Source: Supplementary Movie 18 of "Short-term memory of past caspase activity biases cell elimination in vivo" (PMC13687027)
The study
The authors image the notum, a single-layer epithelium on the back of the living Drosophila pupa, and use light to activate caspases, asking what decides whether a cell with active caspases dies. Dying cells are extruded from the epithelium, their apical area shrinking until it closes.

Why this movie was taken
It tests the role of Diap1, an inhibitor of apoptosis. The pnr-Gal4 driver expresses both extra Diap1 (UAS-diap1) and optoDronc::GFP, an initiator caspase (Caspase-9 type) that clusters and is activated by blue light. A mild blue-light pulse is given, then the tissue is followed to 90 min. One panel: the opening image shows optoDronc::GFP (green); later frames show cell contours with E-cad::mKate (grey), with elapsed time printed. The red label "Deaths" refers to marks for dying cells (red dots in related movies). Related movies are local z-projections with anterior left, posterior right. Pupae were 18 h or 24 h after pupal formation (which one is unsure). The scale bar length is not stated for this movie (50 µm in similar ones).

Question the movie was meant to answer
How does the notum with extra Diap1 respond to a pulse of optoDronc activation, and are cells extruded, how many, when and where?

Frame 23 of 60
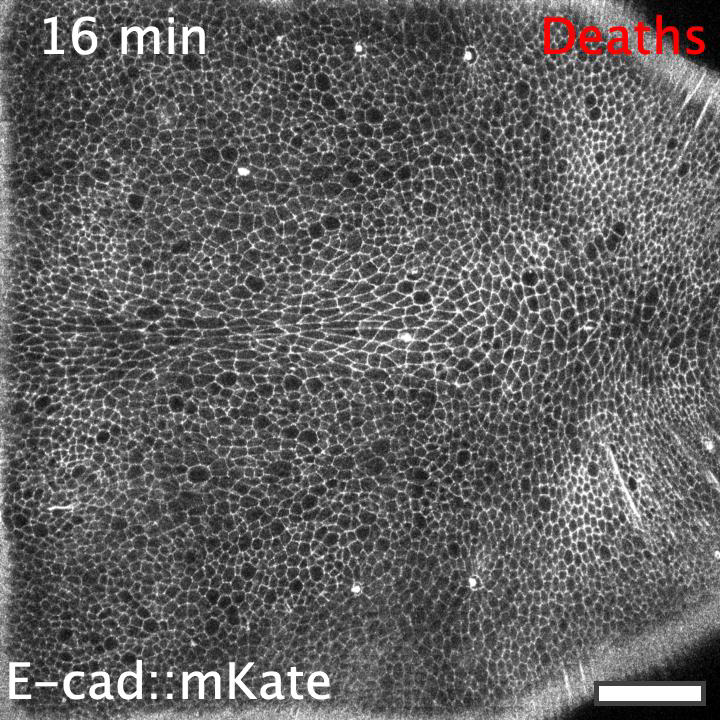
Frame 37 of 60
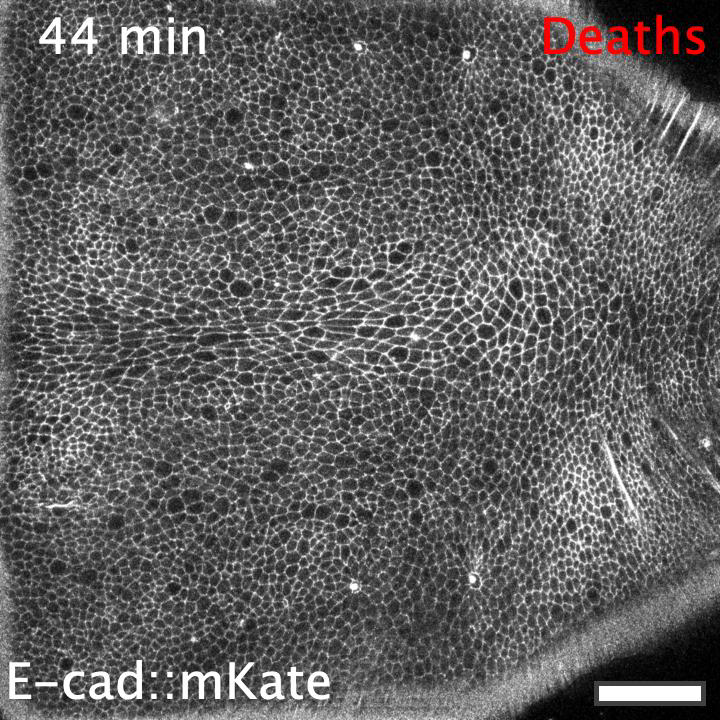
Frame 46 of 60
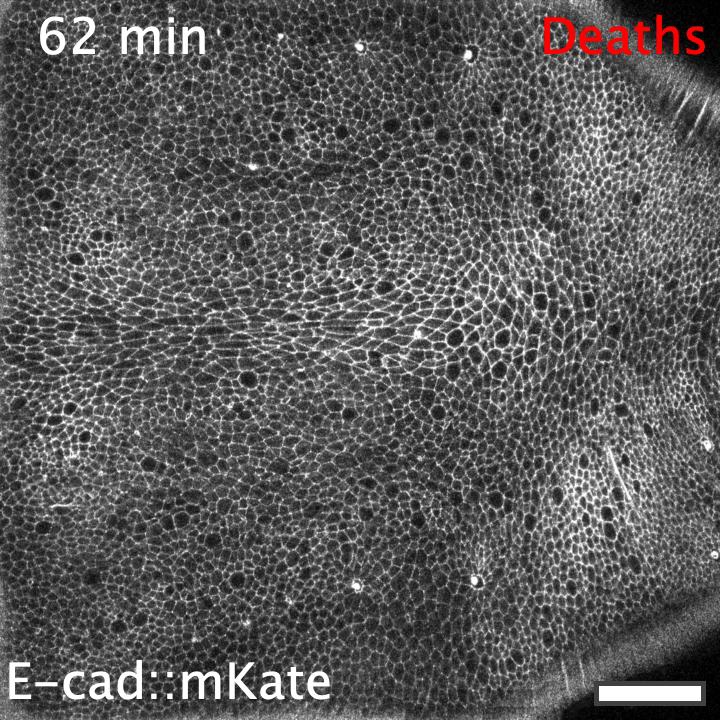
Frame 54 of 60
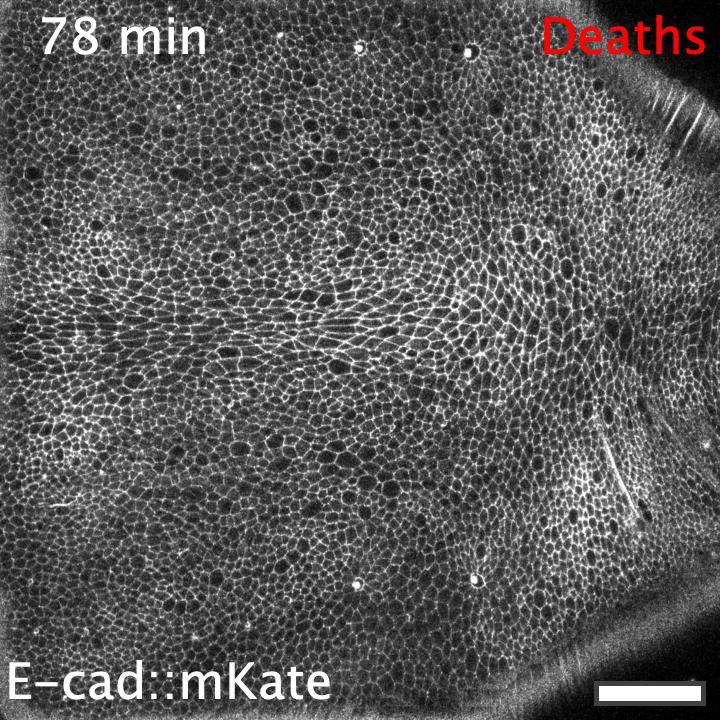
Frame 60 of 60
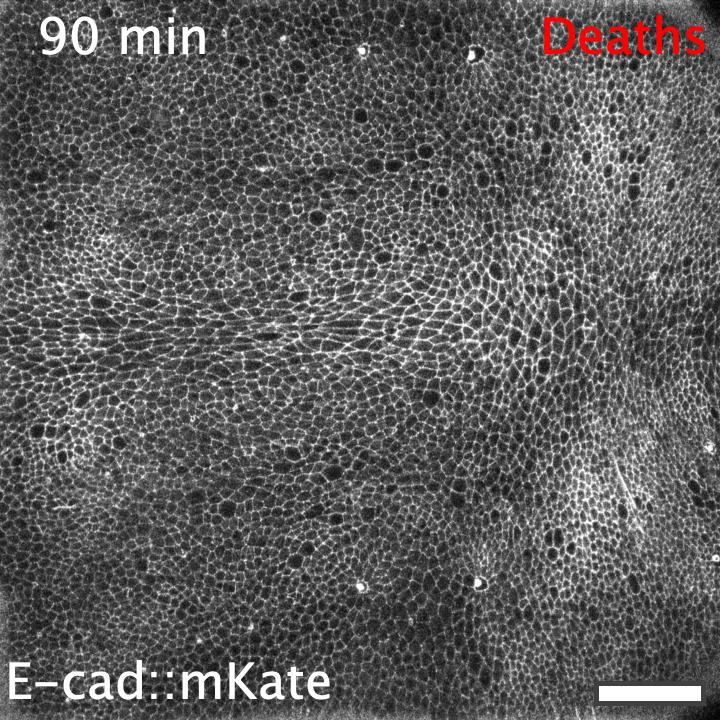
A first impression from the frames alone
Two E-cad-rich sites in optoDronc-poor cells fade in about the same window. Seen: both spots are bright at 56-58 min and dimmer at 62 min. By 66-72 min the midline spot is hard to find and the lateral one is faint, while the posterior-lateral spots stay bright in the same frames. A general loss of focus or bleaching therefore explains this poorly. Both sites match gaps in optoDronc::GFP, and the same Gal4 drives Diap1, so these cells may lack the extra brake too. Inference: if they leave the sheet or close their apex, they would be unprotected cells in a protected tissue and a natural internal control. They carry no death mark. Alternatives are differentiation of a sensory lineage, junction remodelling, or a local change in projection depth.

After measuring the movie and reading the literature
Two bright spots fade, probably by leaving focus
In one movie of a fly tissue protected from cell death, two bright spots dim at about the same time, and the midline one probably is material just off the surface slipping out of the imaged layer rather than an unprotected cell leaving; the other is undecided.

Two things could not be shown. There is no z-stack or cell-type marker, so the depth and identity of the spots are untested. My automatic search for closing cells found only 1 of 18 marked deaths in a related movie, so I withdraw it, and the cell counts, as evidence.

What is seen: in one notum with extra Diap1, 2 of 2 bright E-cadherin spots dim about an hour after the light pulse, to 0.42 (midline) and 0.58 (lateral) of early flux, while the four bristle spots keep 0.84-1.06 and nearby junctions stay sharp. The lateral spot persists, smaller, to 90 min.

The dimming is not one-way. Both spots shrink at 52 min, recover, shrink at 60 min and partly recover by 62-64 min. At 60 min core brightness falls to 0.74 and 0.60 of the neighbouring frames, against 0.96-0.98 for 4 of 4 bristle spots; at 52 min the midline core barely changes (0.95) although its area does. An extruding cell should not reopen twice (inference).

At the midline, ordinary cells share a junction through the spot's position, and by eye both remain when it has gone. One misprojected frame adds a depth test: in frame 16 the outlines around the midline are lost, yet the spot is fully bright. It therefore extends off the junction plane, probably on the basal side (inference). The movies project a limited depth around the junctions, so such material could slip in and out of view. A round gap of about 9 um in optoDronc::GFP beside it would suit a hemocyte, but nothing identifies one. Bright bodies thought to be hemocytes or fat body cells lie beneath this epithelium at this stage. Against this reading, sideways tissue jitter does not predict the dips.

The lateral site is undecided. It was unreadable in frame 16, and a neighbouring outline halves in area for reasons I cannot establish. A small sensory-lineage apex, a known mimic of extrusion, is nearly as likely there as a depth effect, and a leaving cell is not excluded.

The idea of unprotected cells is unsupported: 4 of 4 stable bristle spots also lie on GFP gaps, so a gap does not predict fading, and no gap is shown to be a cell without transgenes.

Nothing similar was found in 5 panels of 2 movies, but the detector also missed most bristles. Both spots are visible, unlabelled, in Supplementary Fig. 6J; 6K shows near-zero extrusions in this genotype. This is most likely a projection effect at the midline, and of small interest.

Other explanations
1. Unprotected Gal4-negative cells extruding: about 0.05 midline, 0.12 lateral. For: both sites on GFP gaps; the source paper counts a few extrusions in some Diap1 nota; one followed cell near each site lost more than half its watershed area (midline 303 to 98-106 px, a dark rounded cell, probably dividing; lateral 419 to 198 px, unexplained). Against: reversible dips, by-eye persistence of the cells at the midline spot, gaps shared by 4 of 4 stable bristle spots. Not excluded at the lateral site.
2. Sensory-lineage cell with a small E-cad-rich apex: about 0.07 midline, 0.3 lateral. For lateral: compact spot at a junction, ring-shaped gap with GFP-positive centre. Against: one-sided; no marker.
3. Junction remodelling or E-cad loss in ordinary cells: about 0.1 each. Against: two fast recoveries; surrounding junction intensity unchanged.
4. Bleaching, whole-field defocus or display scaling: about 0.03; 4 of 4 bristle spots stay bright.
Whether the material lies below or above the sheet (cuticle debris) is not settled; below is favoured by frame 16.

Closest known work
PMC10958205 (opened), nearest: bright moving and stationary collagen IV-GFP bodies, thought to be hemocytes or fat body cells, more than 10 um basal to notum junctions from 16 h to 32 h APF. Same: tissue, stage, bright bodies off the junction plane. Differs: marker, greater depth, no fading measured. Left as new: only the reversible dimming of two spots in one movie, which has no shown biological cause.
PMC10323232 (opened): same laboratory; sensory-lineage cells with small apices are mislabelled as extrusions. Fits the lateral rival; no reversible loss in the passages read.
PMC13687027 (opened): the source; spots visible in Supp. Fig. 6J but not discussed in passages found.
PMC9641648 (opened): no match for the words searched.
PMC9233712 (abstract only): notum extrusion involves apical constriction.

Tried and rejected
Automatic apex closure: withdrawn as evidence, because the positive control failed (1 of 18 marked deaths; 5 of 40 random sites called). At the midline it called a closing for 2 of 5 start frames, at the lateral site 0 of 5. Cell counts within 32 px are also withdrawn: they fluctuate 18-23 at the midline and 18-25 at the lateral site between frames. xy jitter as predictor of dips: no correlation. GFP gap as a predictor of fading: rejected, since 4 of 4 stable bristle spots have one; random positions have a comparable gap (<0.4) within 12 px in 9-18% of cases. Gaps as Gal4-negative cells: untested; gap number rises from 96 to 158 across the five GFP images, suggesting the focal plane changes. Frames 1-15 are five images held three times each.

